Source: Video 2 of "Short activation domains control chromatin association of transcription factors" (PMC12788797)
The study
The authors fuse short activation domains (39–60 amino acids) to one synthetic transcription factor carrying a HaloTag, an estrogen-binding domain and six synthetic zinc fingers. They express it in human U2OS cells with a GFP reporter and study its movement and binding in the nucleus by single-molecule tracking and FRAP (fluorescence recovery after photobleaching).

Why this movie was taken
It is an example FRAP recording of one cell whose factor carries the CITED2 activation domain; the frames do not print the construct name. The HaloTag is labelled with TMR dye and imaged by confocal microscopy; brighter false colour means more labelled factor. Top row, left to right: FRAP movie, nuclear mask, bleach-spot mask (radius 0.75 µm), and overlay with the spot circled. Below, normalized intensity in the spot is plotted against seconds relative to the bleach, from about 5 s before to 55 s after. Bleaching is at frame 16. Scale bar 5 µm.

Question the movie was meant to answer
How does fluorescence in the spot change over time after bleaching, and how fast?

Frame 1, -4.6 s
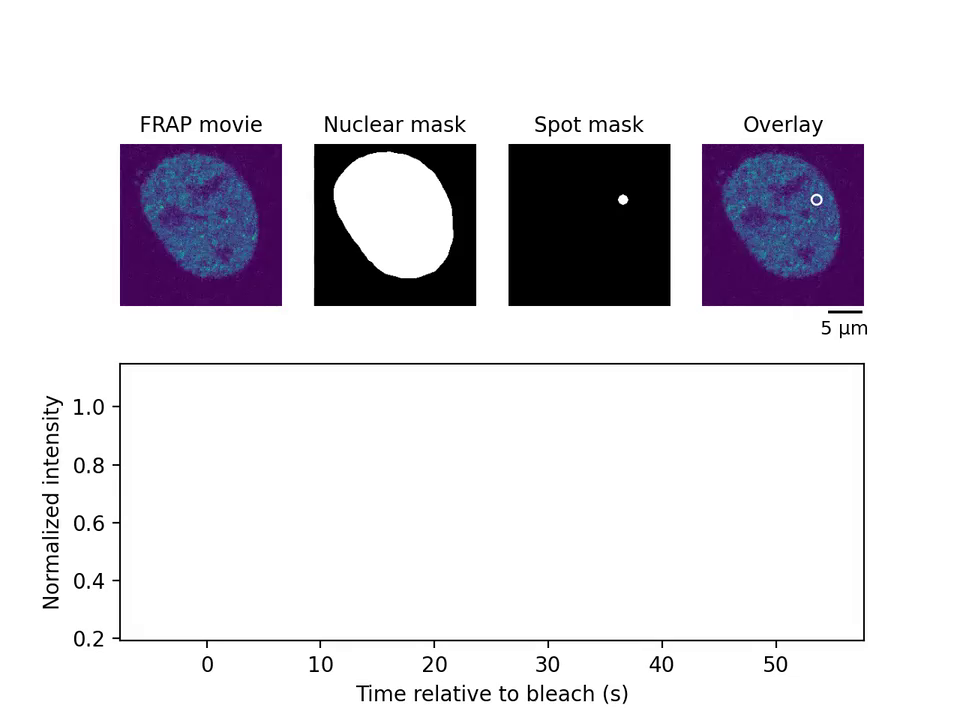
The nucleus of this living U2OS cell is full of a synthetic transcription factor, before any bleaching. Six zinc fingers let the factor grip DNA, and the CITED2 activation domain recruits coactivators; in other work a CITED2 peptide binds the TAZ1 domain of p300 with a dissociation constant near 10 nM (PMC11289882). TMR on the HaloTag reports where the factor is. Estrogen-binding domains typically hold a fusion in the cytoplasm with Hsp90 until ligand releases it. Here the signal fills the nucleus and is nearly absent outside, so the factor has probably been released by ligand and imported.

Within the nucleus, the factor spreads through the nucleoplasm but is depleted to roughly half in several patches, probably nucleoli. Its fine graininess could reflect uneven chromatin binding, but detector noise would look similar, so I would not call these grains binding sites or condensates.

A steady distribution like this can hide constant exchange, as molecules diffuse, bind and let go. The bleach is aimed at a 0.75 µm-radius spot of nucleoplasm near the nuclear edge, under 1% of the nuclear area in this plane, although a confocal laser usually also darkens dye around and above its target. Any return of signal should mostly report unbleached factor moving in, at a rate set by diffusion and by release from binding sites. The spot still matches its surroundings and the trace is empty.

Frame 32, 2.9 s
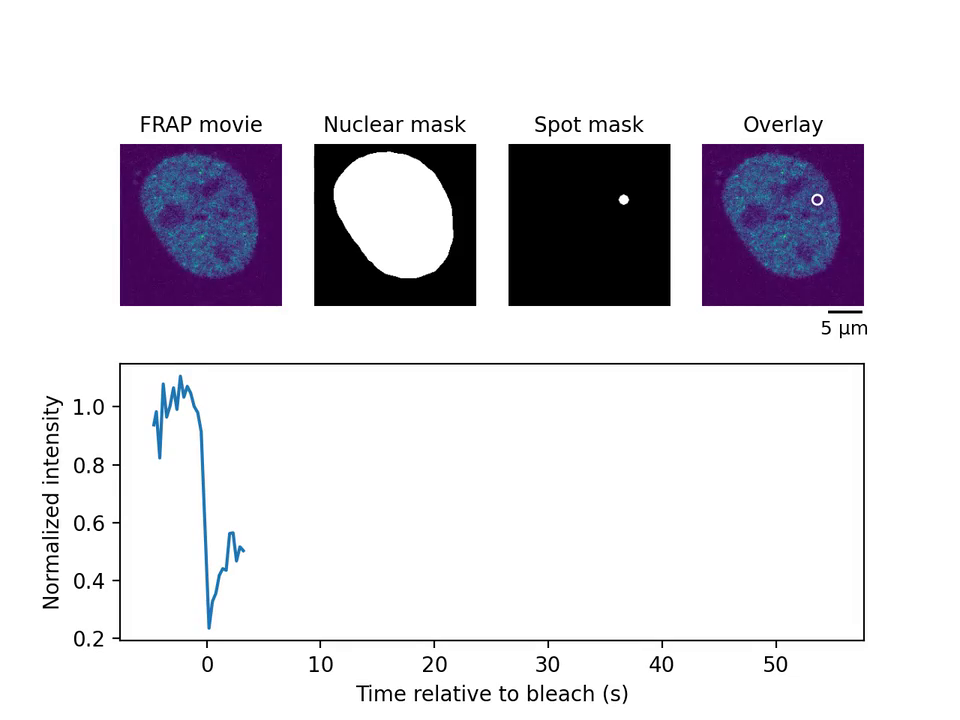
The factor is exchanging within seconds, but more slowly than free diffusion should allow. Spot signal held near 1.0 before bleaching, within noise of about 0.1–0.2, then fell to about 0.24 as the laser destroyed TMR. The laser also darkened a halo around the spot: factor signal fell to about half at 0.75–1.5 µm from the centre, and the whole nuclear plane lost about 3%. Spot signal climbed to about 0.44 within 2 s and now sits near 0.5, roughly a third of the loss regained. The dip from 0.56 is no larger than the pre-bleach flicker, so it is no sign of a plateau.

New synthesis is far too slow to explain this. As the dark region grew shallower it also widened, from a radius of about 1.7 to 1.9 µm, with its total deficit almost unchanged at first. Bleached and bright factor are therefore probably mixing with their neighbours, and TMR returning from a reversible dark state can be only a small part. Freely diffusing nuclear receptor moves at about 1–3 µm²/s in other cells (PMC3954550), which would half-fill even this wider region in roughly a second or less. The slower return suggests that many bleached molecules are held on chromatin and must let go before bright ones replace them. The zinc fingers, CITED2-bound coactivators, or both could hold them; this one cell cannot separate these.

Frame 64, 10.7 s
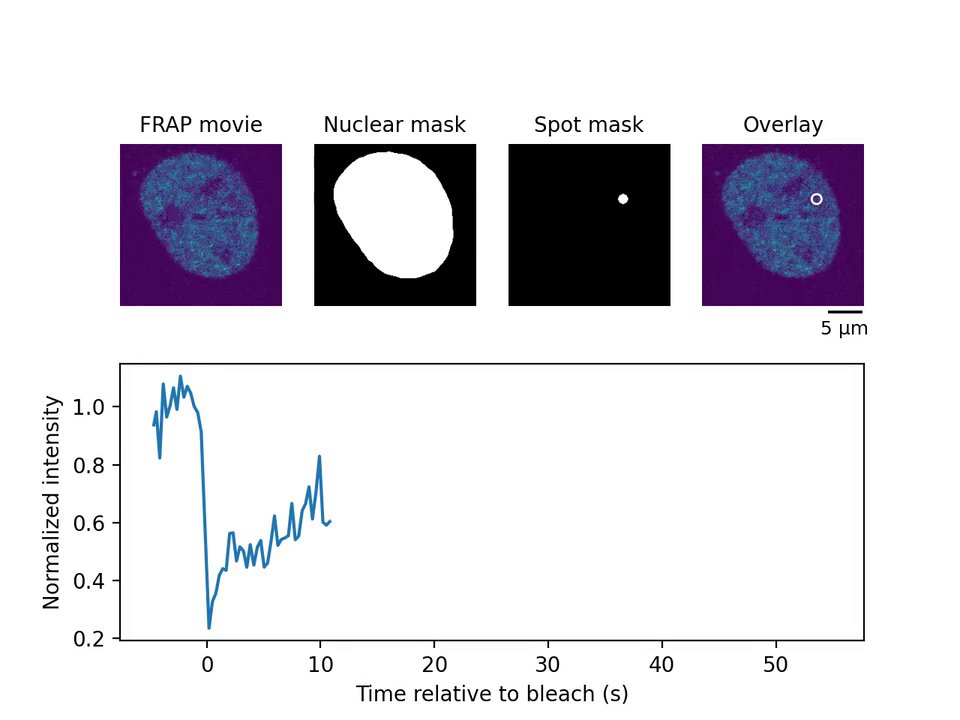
The factor keeps exchanging, but its recovery is now much slower than in the first seconds. Spot signal gained about 0.25 within 2 s of the bleach, hovered around 0.5 until about 5 s, and has since risen to about 0.6–0.7, so roughly half the loss is regained. The single reading of 0.83 fell straight back to 0.60 and is not an event.

A quick start and slow tail suggest two populations: factor that is free or only briefly bound, which mixes first, and factor held on chromatin for several seconds or more. The dark region spread early, but since about 2–5 s it has grown shallower at a nearly constant radius of about 2 µm, as expected if bound molecules let go where they sit. Repeated release and rebinding could also slow the tail, and at this depth the difference is still small. Simple exchange should slow steadily, so the apparent pause and renewed climb are probably noise; the nucleus itself has hardly moved.

Elsewhere the factor keeps its nucleoplasmic pattern, so the bright pool is barely depleted. The curve shows no plateau yet, so neither a half-time nor a stably bound fraction can be fixed.

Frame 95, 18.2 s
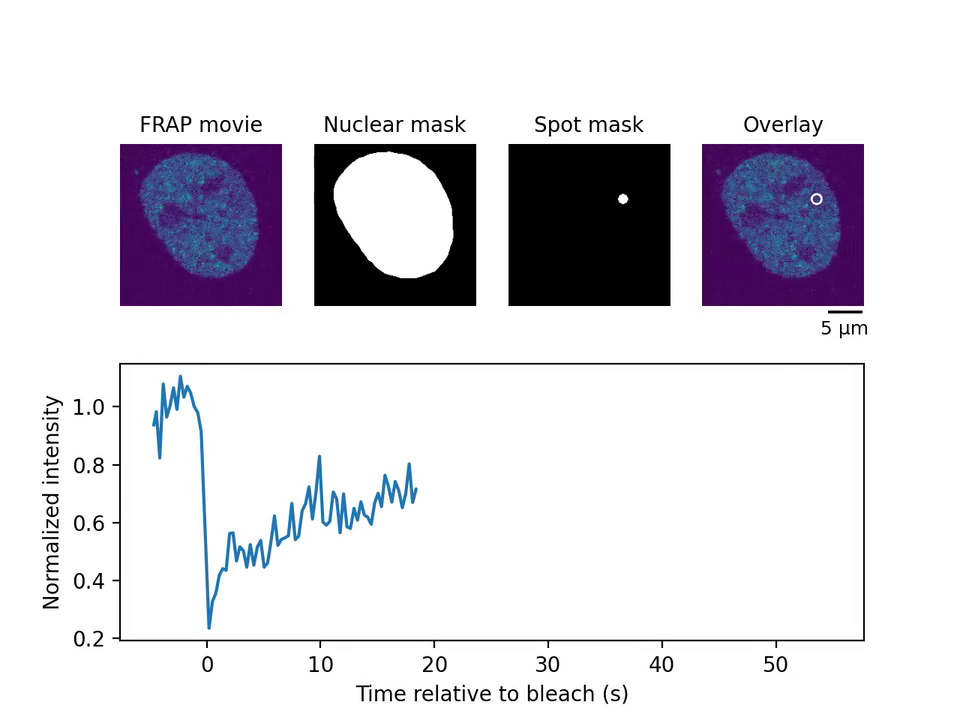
The bleached factor is still being replaced, but slowly: spot signal averaged about 0.63 from 11 to 14 s and about 0.7 from 15 to 18 s. A bit over 60% of the loss is now regained. The gain is now only about 0.01-0.02 per second, against more than 0.1 per second just after the bleach. This slowing supports a fast-refilling pool plus factor that stays on chromatin longer or repeatedly rebinds. The reading of 0.80 is within flicker, as are the small dips.

The curve now brackets the half-time. If the factor eventually exchanges completely, half the loss came back by roughly 10 s; if recovery stopped near the present level, its midpoint fell within the first few seconds. The remaining deficit could therefore be slowly releasing factor or a more stably bound fraction, and only the later curve can separate them. The nucleoplasm and its depleted patches, probably nucleoli, are unchanged, so exchange continues within a nearly steady distribution.

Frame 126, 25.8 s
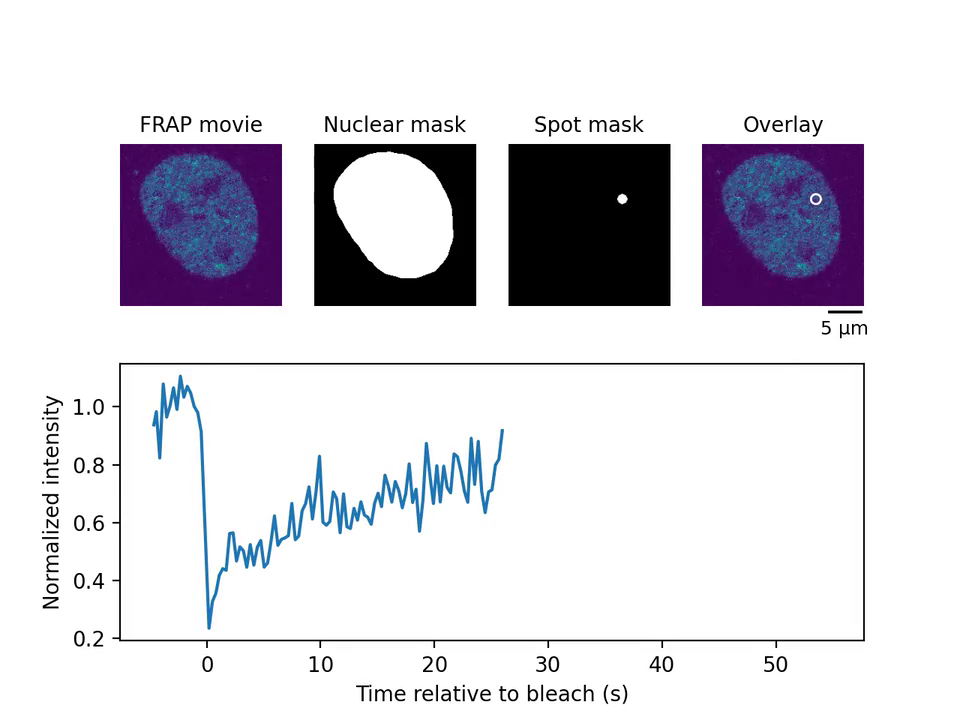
The spot is still trading bleached factor for bright factor, now at a slow creep: signal averaged about 0.75 over this interval, against roughly 0.7 just before, so about two-thirds of the loss is regained. The gain is about 0.01 per second or less. The last climb to 0.92 starts from a dip to 0.63 and is not clearly beyond the flicker, so I would not read it as near-complete recovery.

Because the average is still edging up, at least some factor missing at 18 s was releasing slowly rather than permanently held. Any stably bound fraction is now at most about a third, and probably less. Such a tail fits chromatin binding lasting roughly ten seconds or more, or shorter binding with repeated recapture nearby. The curve alone cannot choose, but the dark region helps: its depth is near a third of its starting value plus a little, while its radius is still about 2.1 µm. Spreading by repeated capture and release should by now have widened it to about 2.4–2.8 µm, so slow release in place is favoured, in this one cell.

The nucleoplasm and its depleted patches keep their pattern, so turnover still occurs without visible redistribution of the total factor. A plateau is not established.

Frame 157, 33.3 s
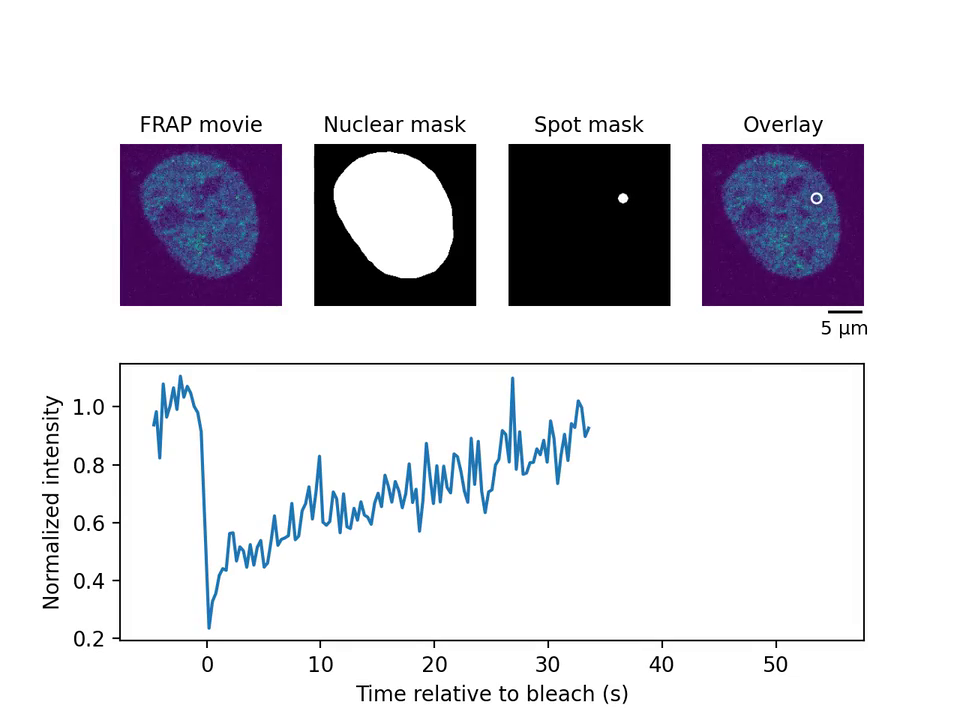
Most of the bleached factor has now been replaced, so little of it can be locked in place on the minute scale. Spot signal averaged about 0.87 over this interval, against about 0.75 before; the last two seconds run somewhat higher, but within the flicker. Roughly 80–90% of the loss is regained, which leaves a stably bound fraction of perhaps 10–20% at most. The single 1.10 reading fell straight back and is not an event.

Since about 5 s, after the fast start, the gain has averaged about 0.012 per second and has been nearly linear. Simple release should decelerate, but with this noise a slow exponential would look much the same, and the nucleus has moved too little under the fixed spot to matter. Near-complete exchange puts the half-time at roughly 7–8 s and favours slow release over permanent binding. The dark region has kept filling in at a radius near 2 µm instead of spreading outward, which again points to release from chromatin more than to repeated recapture. The nucleoplasmic pattern and its depleted patches persist, so molecules turn over while the distribution holds. A plateau still needs later points.

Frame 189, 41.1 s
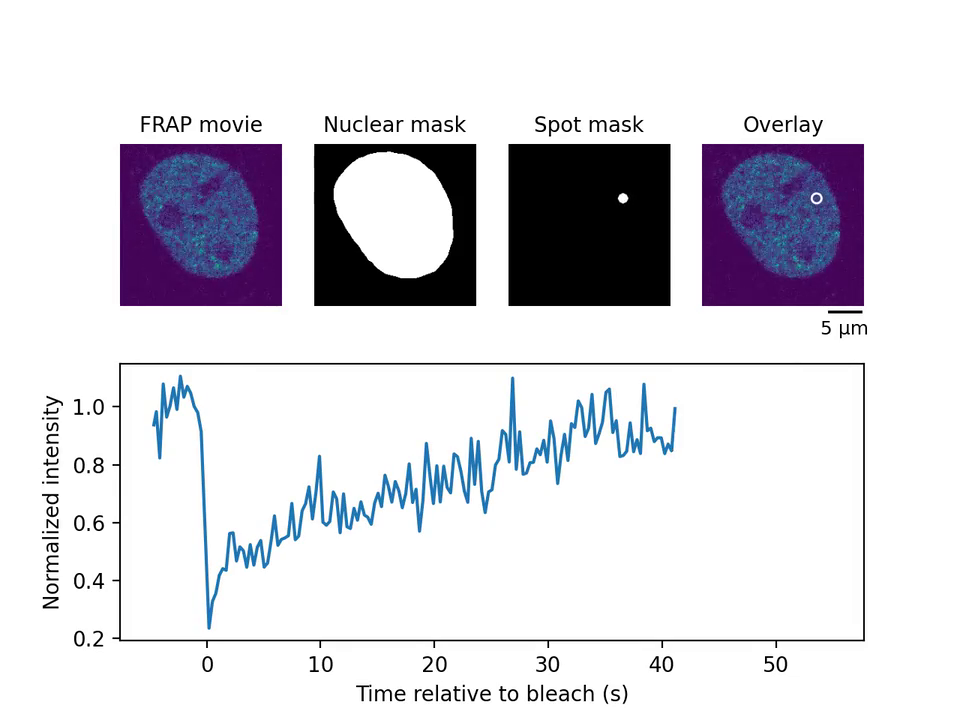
Recovery has levelled off for now: replacement of bleached factor by bright factor is close to complete, and the two are probably leaving and entering the spot at nearly matching rates. Spot signal averaged about 0.92 here, near 0.95 until 36 s and about 0.9 since, so the steady climb has stopped. The single 1.08 reading and the last jump to 1.0 are within flicker.

About 85–90% of the loss is regained, so 10–15% could still be held or slowly releasing. Dye lost to imaging is a poor explanation for this gap: the whole nucleus has dimmed by only about 1% since the bleach. A shallow depression is left where the bleach was, about as wide as before.

With a level near 0.92, half-recovery falls at roughly 7–9 s. Most factor therefore probably binds chromatin reversibly, with release and rebinding completed within tens of seconds, while the nucleoplasmic pattern persists.

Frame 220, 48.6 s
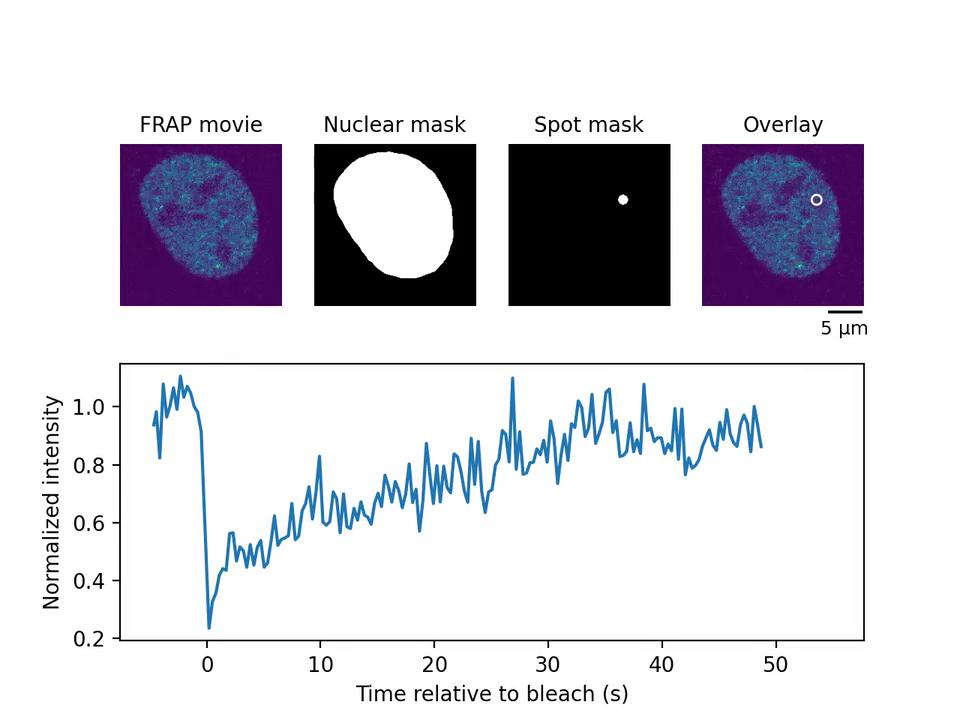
Exchange in the spot has reached an apparent plateau, with bleached and bright factor now probably leaving and entering at nearly equal rates. Spot signal averaged about 0.89 over this interval, against 0.92 before, and has shown no sustained climb since about 33 s. The slump to about 0.8 near 42–44 s reversed and is within flicker.

The remaining gap of about 10% is harder to interpret. The climb since the bleach fits a time constant near 18 s, so part of the slowly releasing factor would still be missing here; a small fraction held for much longer would look the same. Loss of dye explains little: the bleach removed about 3% of the signal in the nuclear plane, imaging about 1% more, and the trace behaves as if already corrected for both. Local signal in patches of this size also wanders by several per cent, so the gap may be partly chance.

With a plateau near 0.9, half-recovery falls at roughly 7 s. Most CITED2 factor is thus mobile, probably slowed by reversible chromatin binding, while its nucleoplasmic pattern and depleted patches persist.

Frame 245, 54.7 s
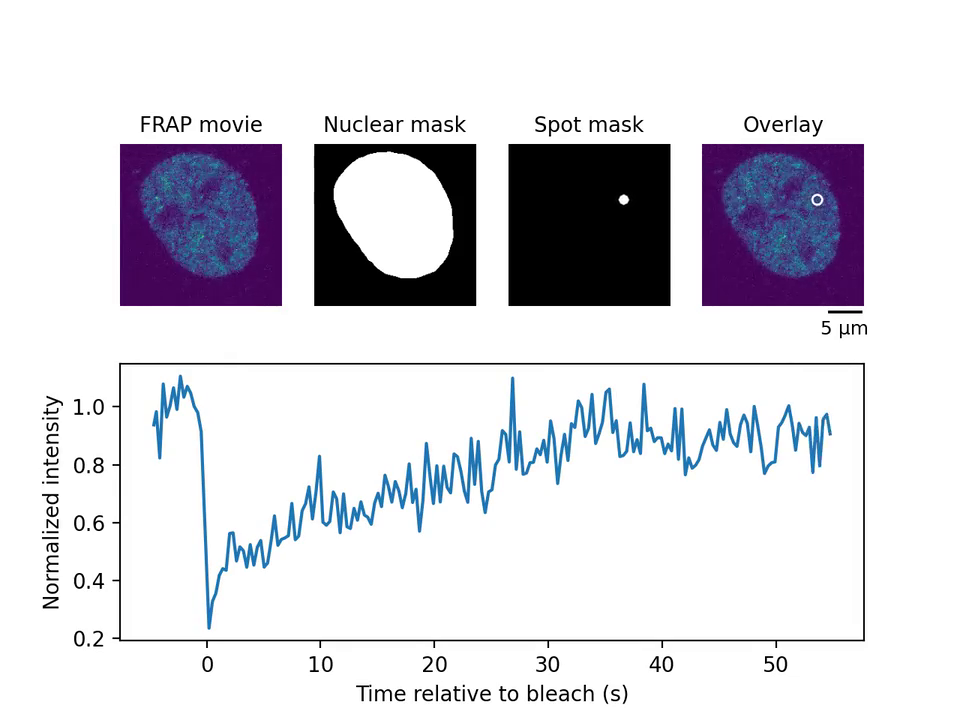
The factor has stayed at its exchange plateau to the end of the recording: signal in the spot averaged about 0.9 over these last 6 s, as it has since about 33 s. The dip to 0.77 near 49 s and the rise to 1.0 near 51 s are flicker.

About 85–90% of the loss came back, with half-recovery near 7 s if 0.9 is the endpoint. The slow climb fits a time constant of roughly 18 s heading for about 0.95, so slow release could explain part of the 10% gap. The flat trace also allows a small long-held fraction, or chance: patches of the same size elsewhere in the nucleus drifted with a spread of about 8% between the start and end of the recording.

The bleached molecules have not stayed put. Nucleoplasm more than 5 µm from the spot has dimmed by about 4% since the bleach, while the nucleus as a whole lost only about 1%, as expected if darkened factor has mixed through the nucleus.

Most CITED2 factor therefore leaves and re-enters this region within tens of seconds, probably through repeated chromatin binding and release, while the nucleoplasmic pattern persists. Whether the activation domain sets this pace requires other constructs and more cells.

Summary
The synthetic factor's zinc fingers grip DNA, while its CITED2 domain can recruit coactivators such as CBP/p300, as known from other work (PMC11289882). TMR on the HaloTag shows the factor filling the nucleoplasm, with patches of depletion that are probably nucleoli. This distribution persists throughout, although its molecules keep exchanging.

Before the bleach, spot signal flickered around 1.0. Bleaching darkened the local dye, and signal fell to about 0.24 at 0 s, with a dimmer halo reaching about 2 µm from the centre. Bright factor brought the spot to about 0.44 within 2 s and 0.5 by 5 s, as the dark region first widened. A slower, nearly steady climb followed, to about 0.6–0.65 near 11 s, 0.75 near 20–25 s and 0.9 by about 33 s, while the dark region grew shallower without widening much more. Signal then stayed near 0.9 to 55 s. Nucleoplasm far from the spot dimmed by about 4% after the bleach, consistent with bleached molecules mixing through the nucleus.

New synthesis is too slow to explain this. Free diffusion should half-fill the region in about a second or less, so most factor is probably slowed by chromatin binding and release.

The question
Spot fluorescence drops by about three-quarters at the bleach, partly recovers within 2 s, then climbs for about 30 s to a plateau near 0.9. About 85–90% of the loss returns, with half-recovery at roughly 7 s, plausibly 5–8 s given the noise. The slow climb has a time constant near 18 s.

The movie answers clearly how this one spot changes, and partly how fast. The 10.7 s frame shows the drop and fast start, 25.8 s the slow climb, and 41.1 and 54.7 s the plateau. Flicker of 0.1–0.2 prevents a precise rate. One cell cannot show CITED2's contribution; in the paper's companion recording, a cell with the HIF1α domain recovered faster, with a half-time of about 1.5 s and a plateau near 0.84, but one cell each proves nothing about the domains.

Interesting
1. Fast spreading, then filling in place. The early rise (0–2 s) far outpaces the later one. The dark region first widened with its total deficit nearly unchanged, which suggests mixing of mobile factor and makes reversible TMR darkening a minor cause. Later it lost over half its depth at a radius near 2 µm, where diffusion with rebinding should have widened it to about 2.7 µm or more. This favours slow release from chromatin. I am moderately sure. Test with many cells, faster sampling, fixed-cell controls, several spot sizes, and single-molecule residence times.

2. A gap of about 10%. It could be factor held for minutes, slow release still under way, or chance, since same-size patches elsewhere drifted with a spread of about 8%. Dye loss from imaging was only about 1%, too small to explain it. I am unsure which. Test with longer recordings, more cells, and constructs lacking the zinc fingers or CITED2.

3. Depleted patches. They hold a bit under half the nucleoplasmic signal from -4.6 to 54.7 s, so factor does not accumulate there despite its mobility. I am fairly confident these are nucleoli; weak binding or physical exclusion could explain the depletion. Test by co-labelling a nucleolar marker and comparing HaloTag alone and CITED2 mutants that cannot bind CBP/p300.

